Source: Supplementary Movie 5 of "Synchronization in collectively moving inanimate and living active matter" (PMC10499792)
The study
The authors compare how groups move in confinement in two systems: cultured human aortic endothelial cells on adhesive micropatterns, and battery-driven toy balls ('weaselballs'), each rolled by an internal unbalanced motor.

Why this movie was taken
It tests how a group responds when its make-up is changed. It is a compilation with title cards; the first reads 'Sensitivity to high numbers'. According to the text, the ball experiments use a circular arena (0.9 m across in the number series): balls are added step by step; a tightly packed group is preselected for matching natural frequencies; some balls are replaced by balls with motors switched off. In the cell experiment, 10% of the cells were pre-treated with the actin polymerization inhibitor MycB, labelled with the dye TAMRA, then mixed with untreated cells on circular patterns. The last frame shows two grey panels side by side, with a clock of 00:08 hh:mm and a 100 µm scale bar. Unsure: the exact order of sections, how the two panels differ, whether TAMRA is displayed, and the frame interval. The clock belongs to that section only.

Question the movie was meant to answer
How do the number and make-up of individuals affect the movement of confined balls and cells?

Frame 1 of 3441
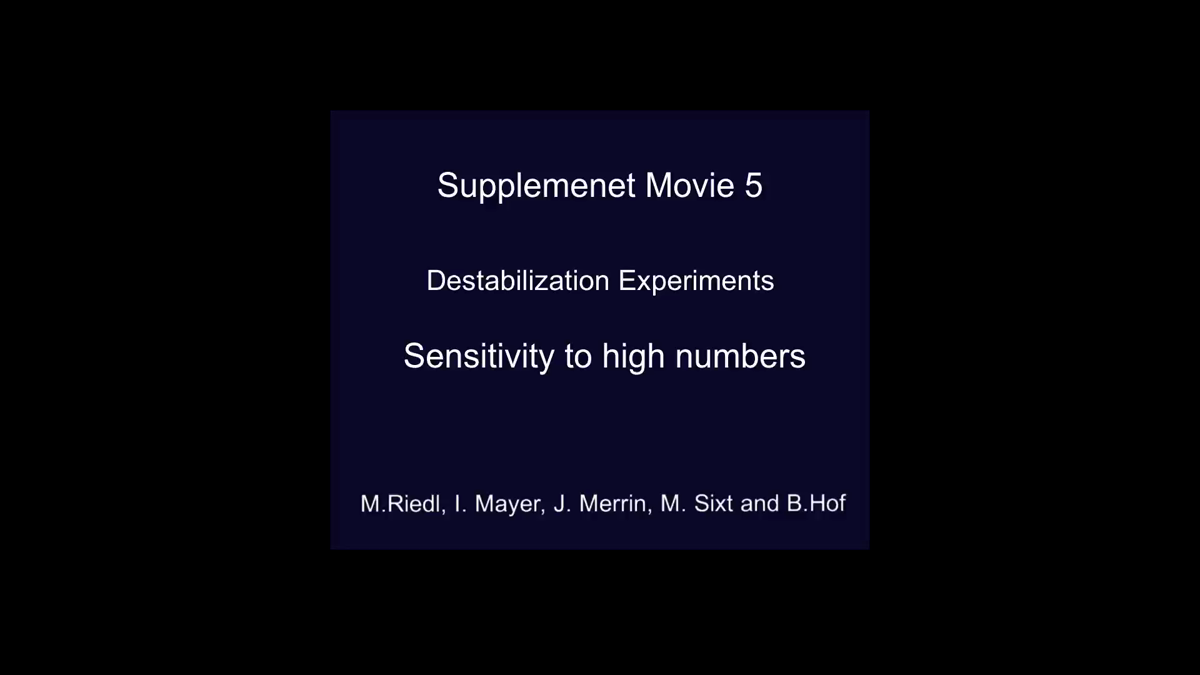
Two kinds of self-propelled group are compared here, and the opening card, "Destabilization Experiments: Sensitivity to high numbers", shows neither moving yet, so their starting state is unknown. Human aortic endothelial cells normally line the aorta. In such cells generally, actin polymerization pushes the leading edge forward, actomyosin contracts the body, integrins grip the matrix, and VE-cadherin junctions couple each cell mechanically to its neighbours. On an adhesive island the cells cannot leave, and in other confined epithelial and endothelial layers this coupling often turns individual crawling into shared rotation. A weaselball has no cytoskeleton, adhesion or signalling: an unbalanced motor rolls it, and it presumably influences others only through contact and the arena wall. Order common to both would therefore point to physical interaction rather than a cell-specific signal.

The experiments disturb that order by changing who is in the group. The card's wording suggests the ball series comes first, with balls added until crowding perhaps limits each one's freedom to roll. Matching motor frequencies tests whether individual variation matters, and unpowered balls act as passive obstacles. MycB-treated cells are the living counterpart: with actin assembly inhibited, they should protrude poorly and may drag on untreated neighbours.

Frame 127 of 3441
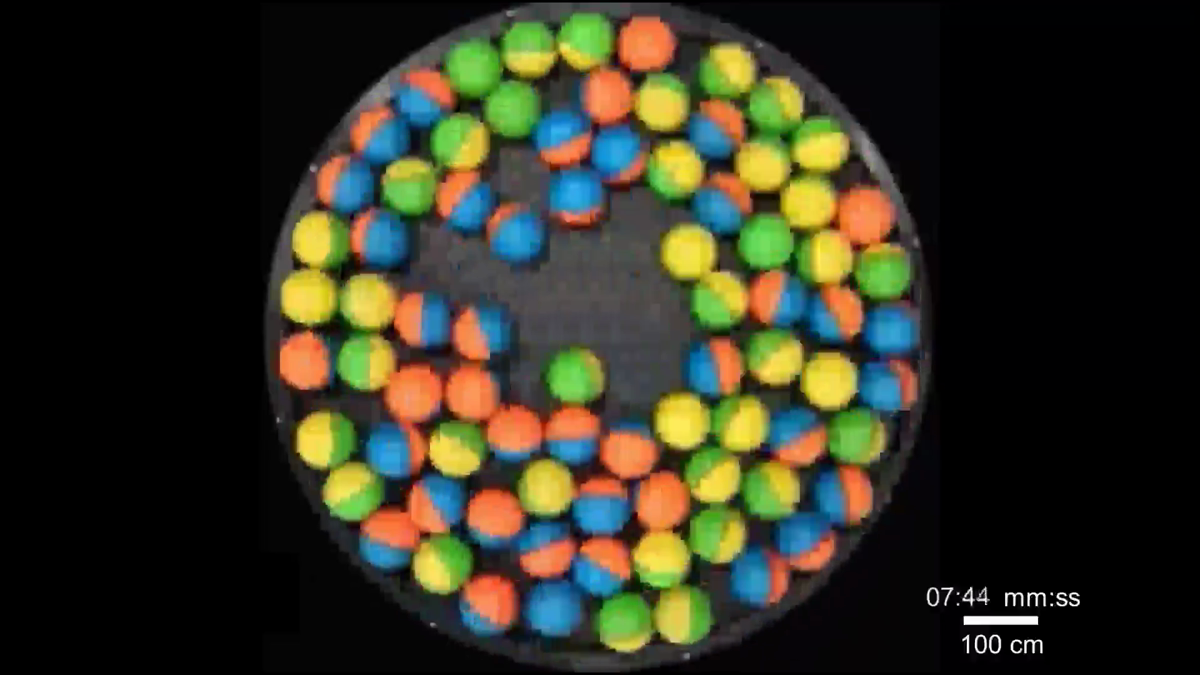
The weaselballs are already circulating together when they first appear. Roughly 80 of them form a band several balls deep around a nearly empty centre, and between 07:43 and 07:44 the row along the wall shifts counterclockwise by about 40 to 45 degrees, keeping its order as it goes. Since the balls have no known attraction or adhesion, persistent rolling plus collisions probably explains this: a ball reaching the wall is deflected along it, neighbours block its way back inward, and a shared direction lets each ball keep rolling without meeting oncoming ones. Other self-propelled particles likewise accumulate at boundaries. Circulation would in turn help hold the centre open.

The order is incomplete. Small gaps separate many balls, the void extends toward one side where the band thins, and one ball sits at the void's inner edge. The group therefore still has room to rearrange at this number and is not jammed. Endothelial cells would add junctional pulling and substrate grip, neither of which this shared motion requires. The "100 cm" bar is probably mislabelled, since a 0.9 m arena would make it about 10 cm.

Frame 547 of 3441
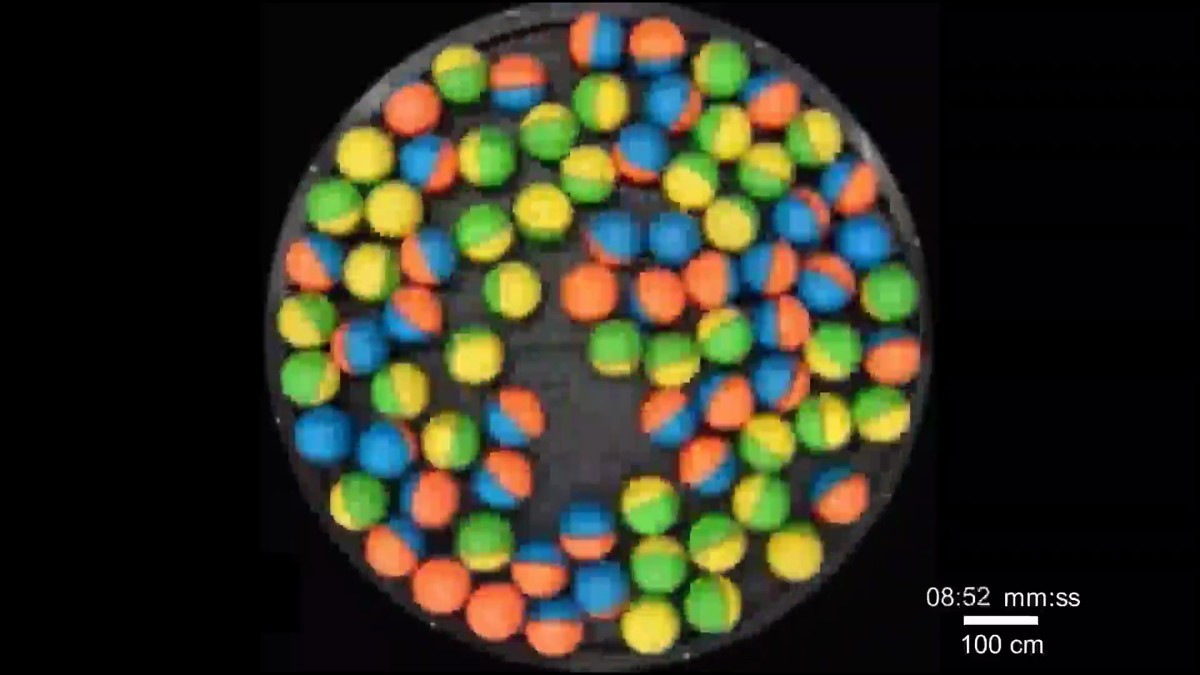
The weaselballs circulate as one group through all 68 seconds, while the open centre inside that flow keeps filling and clearing. The wall row turns counterclockwise at about 46° per second, one lap in roughly 8 seconds, and the layers inside it turn faster, at about 63° and 83° per second. These rates all amount to 30 to 33 cm per second along the path, so each ball keeps about its own rolling speed and the inner layers lap the outer ones; the group flows rather than turning as a rigid disc. The centre opens widely near 08:18 and by 08:52 survives only as an off-centre corridor, yet the wall row still turns at over 40° per second then. The hole is therefore a fluctuating feature, and its loss does not mean that circulation has stopped.

At 08:22 a hand sets one more ball among them. The flow does not falter, so one extra ball does not destabilize it here, and the centre was already filling and clearing beforehand. Wall guidance probably keeps the circulation going, while collisions, aided by each motor's own wobble, knock balls inward. The balls cover roughly two-thirds of the floor, which leaves space to slip past neighbours. In an endothelial layer, junctions and matrix adhesion would be expected to restrain such rapid shearing between layers.

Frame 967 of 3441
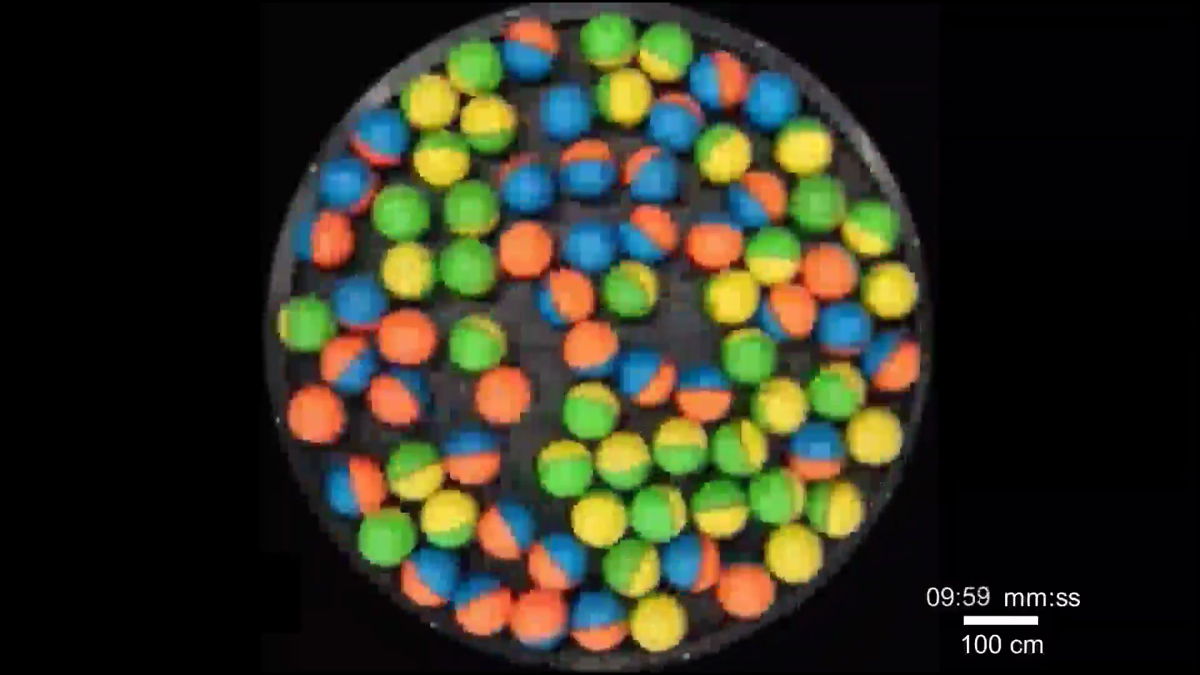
The weaselballs keep circulating without a break, although the centre of the group opens and fills repeatedly. Clear openings at 09:03 and 09:48 alternate with a centre that is more than half covered at 09:37 and about three-quarters covered by 09:57 to 09:59. Each swing takes only a few seconds, and the centre's filling shows no regular rhythm. Throughout, the wall row holds its counterclockwise rate of about 46° per second. At the fullest moment the middle layer slows to about 46° from its usual 60 or more, while the wall row barely changes. Crowding of the centre thus seems to brake the inner balls first.

A hand adds another ball at 09:30 to 09:31, the second addition so far, and again circulation continues across it. The group therefore tolerates these single additions for now, and recovery of the hole is reshuffling within a flow that never stopped. Probably balls that roll along the wall in the same direction keep one another aligned, while a ball that turns inward is swept up again by the circling band. Endothelial cells could resist such breaks by holding neighbours through junctions, whereas these balls presumably have only contact to maintain order.

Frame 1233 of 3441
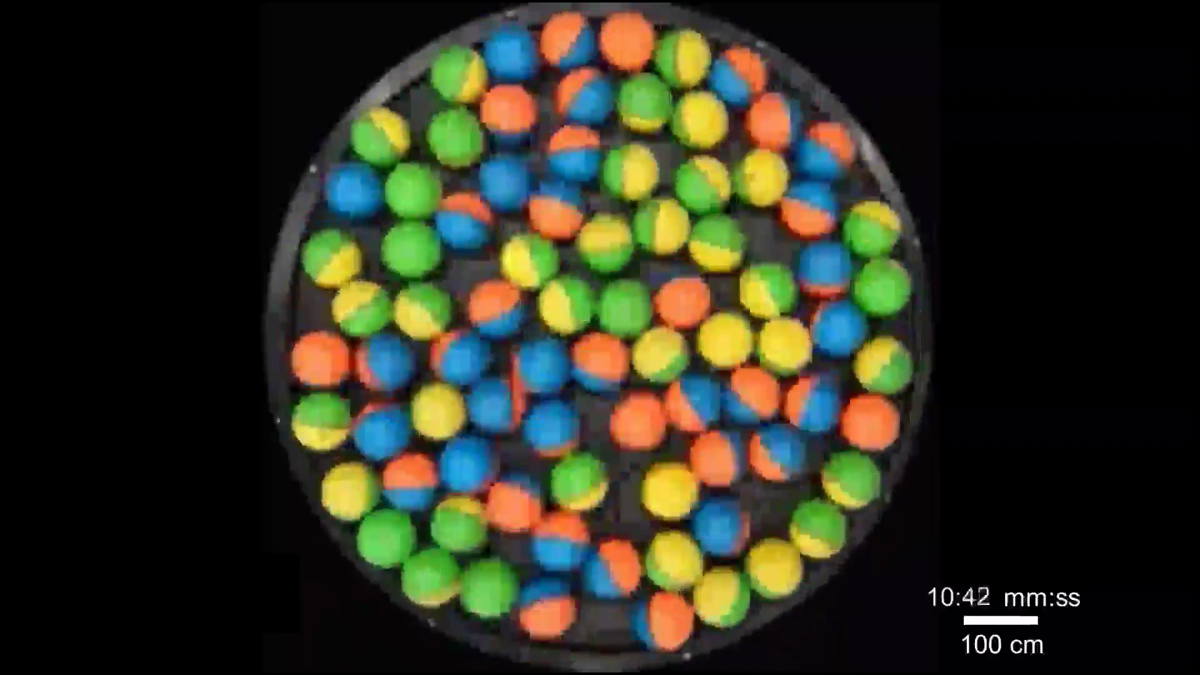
The weaselballs lose their collective circulation. Until 10:25 the wall row still turns counterclockwise at about 45° per second, and a central opening forms at 10:14, is invaded at 10:21 and returns at 10:23 to 10:25. Then the flow breaks within about three seconds: a gap opens along the wall, the row slows to about 17° per second at 10:26, and net rotation is near zero from 10:28 on. The centre fills and stays mostly covered to 10:42, with no reopening. This differs from all the earlier fillings, because in those the flow carried on.

The stalled balls are still active, but most now stay close to where they are from one second to the next, jostling with no common direction, and breaks appear in the wall row. No ball is added in this interval; the last addition came nearly a minute earlier. The same number can therefore sustain circulation for some time and then lose it, as if crowding brought the group near its limit and one chance blockage tipped it over. That trigger is a guess, since the first ball to stall cannot be picked out. Endothelial cells could perhaps pass such a blockage by deforming, which rigid balls cannot do.

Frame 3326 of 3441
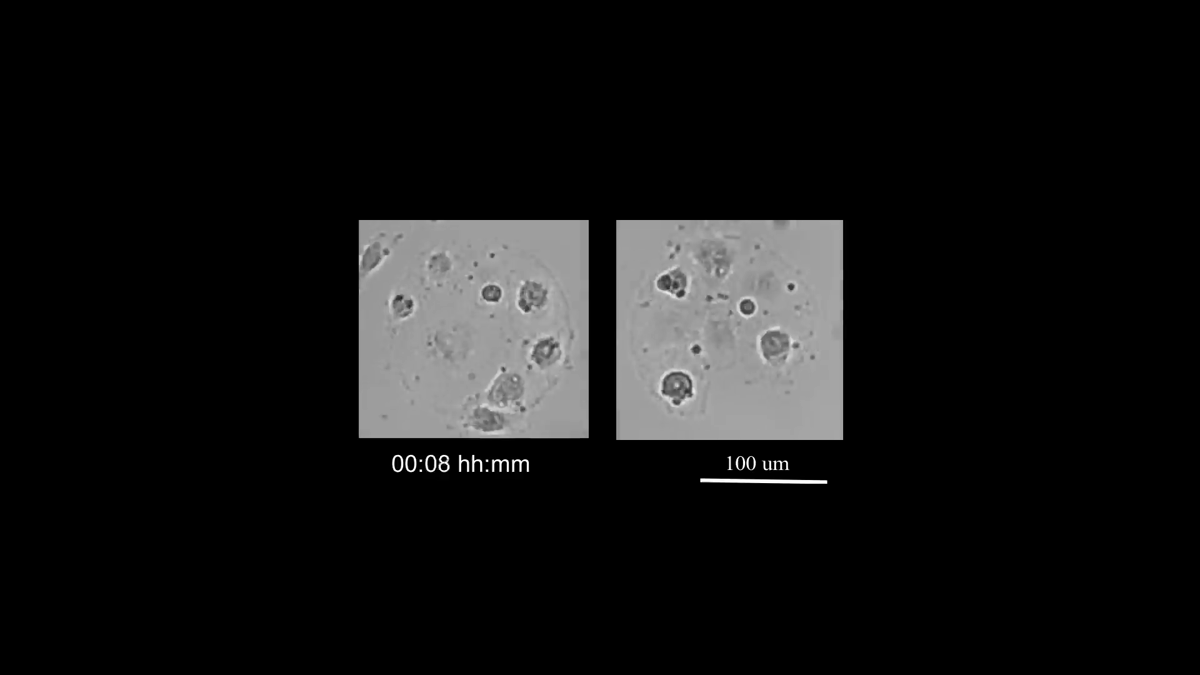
Several groups now show what permits or stops shared rotation. Under "Density independency", seven balls fill a small arena, six around one. For 22 seconds they jostle and swing back and forth without net turning; then the outer six begin rotating counterclockwise at over 200° per second and continue to the end. Close packing therefore does not by itself prevent rotation. Under "Sensitivity to non-cooperative individuals", about 70 balls circulate at about 37° per second. A hand adds one at 00:20, unpowered or not; a gap opens along the wall after a minute and net rotation stops near 01:20. Which balls lack power cannot be seen, so the cause rests on the card.

Endothelial cells follow, on islands about 315 µm across with a TAMRA-labelled, MycB-treated minority, over 15 hours. The outer cells of two islands turn slowly clockwise, about 11° per hour, and treated cells at their rims travel at similar rates, as if carried by neighbours. Two other islands show almost no net turning. Three cells in a TAMRA-only group circle clockwise about twice in two hours, so the dye does not abolish rotation.

The last card says the population on the final two islands, about 140 µm wide, is MycB-treated. At 00:08 several cells are compact with dark surface knobs, possibly blebs, while others are flat. In other cells a related mycalolide disrupts actin and rounds the cell (PMC6525181), which fits. Single views here cannot yet show their motion.

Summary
Two kinds of group move under confinement. Weaselballs roll by internal motors and presumably interact only by contact. Endothelial cells crawl using actin, grip matrix and can couple through junctions.

About 80 balls circulated counterclockwise from 07:43 to 10:25, the wall row at about 46° per second and inner layers faster, all near 30 cm per second. The central hole filled and reopened within seconds, but the flow continued. A hand added one ball at 08:22 and another at 09:30. At 10:25 to 10:28 rotation stopped, the centre filled, and neither recovered by 10:42.

Seven closely packed balls jostled for 22 seconds, then rotated together to the end. A group of about 70, labelled as containing non-cooperative individuals, circulated at about 37° per second, received one ball at 00:20 and stopped near 01:20.

Among cell islands with a TAMRA-labelled, MycB-treated minority, two turned slowly, about 11° per hour at the rim, and two hardly turned. A TAMRA-only group completed about two turns in two hours. On two islands labelled as MycB-treated, cells changed shape and place over four hours; rim cells on one drifted piecemeal clockwise, and the other had no consistent direction.

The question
Number matters, but not simply as packing. Circulation at about 80 balls survived the two additions at first and failed nearly a minute after the second (frames 1129 to 1147), consistent with crowding bringing the group near a limit. Seven packed balls could still rotate (frames 1687 to 1823). No untouched group was followed equally long here, so the additions cannot be proved to be the cause.

Make-up is answered in part. The non-cooperative ball group lost rotation, but its unpowered balls cannot be recognized. In mixed cell islands rotation was slow or absent, without a matched untreated island in this movie. The TAMRA-only group rotated, so the dye is an unlikely explanation, while the MycB-treated islands showed no sustained shared rotation. This supports a need for intact actin assembly. The matched-frequency experiment has no titled section here.

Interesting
First, a filled centre and lost circulation are different events. The hole vanished many times while the flow continued, and only the last filling came with a stop. The centre was also more often covered after each addition, on average about 22%, then 28%, then 36%, while the wall row's speed stayed the same. Confidence in the measurement is good; number and elapsed time are confounded. Repeating each number for several minutes would separate them.

Second, the seven balls switched from jostling to fast rotation without any visible change in number or arena. They may have aligned their rolling phases, as coupled oscillators can. Confidence in the switch is high, in the cause low. Transparent balls with marked motors could test it.

Third, on the two turning islands, treated cells at the rim advanced about as fast as the untreated layer around them. Neighbours may drag them, or they may have recovered some motility. Confidence is moderate for the matching rates and low for the cause. Imaging actin and traction in labelled cells would distinguish carrying from crawling.

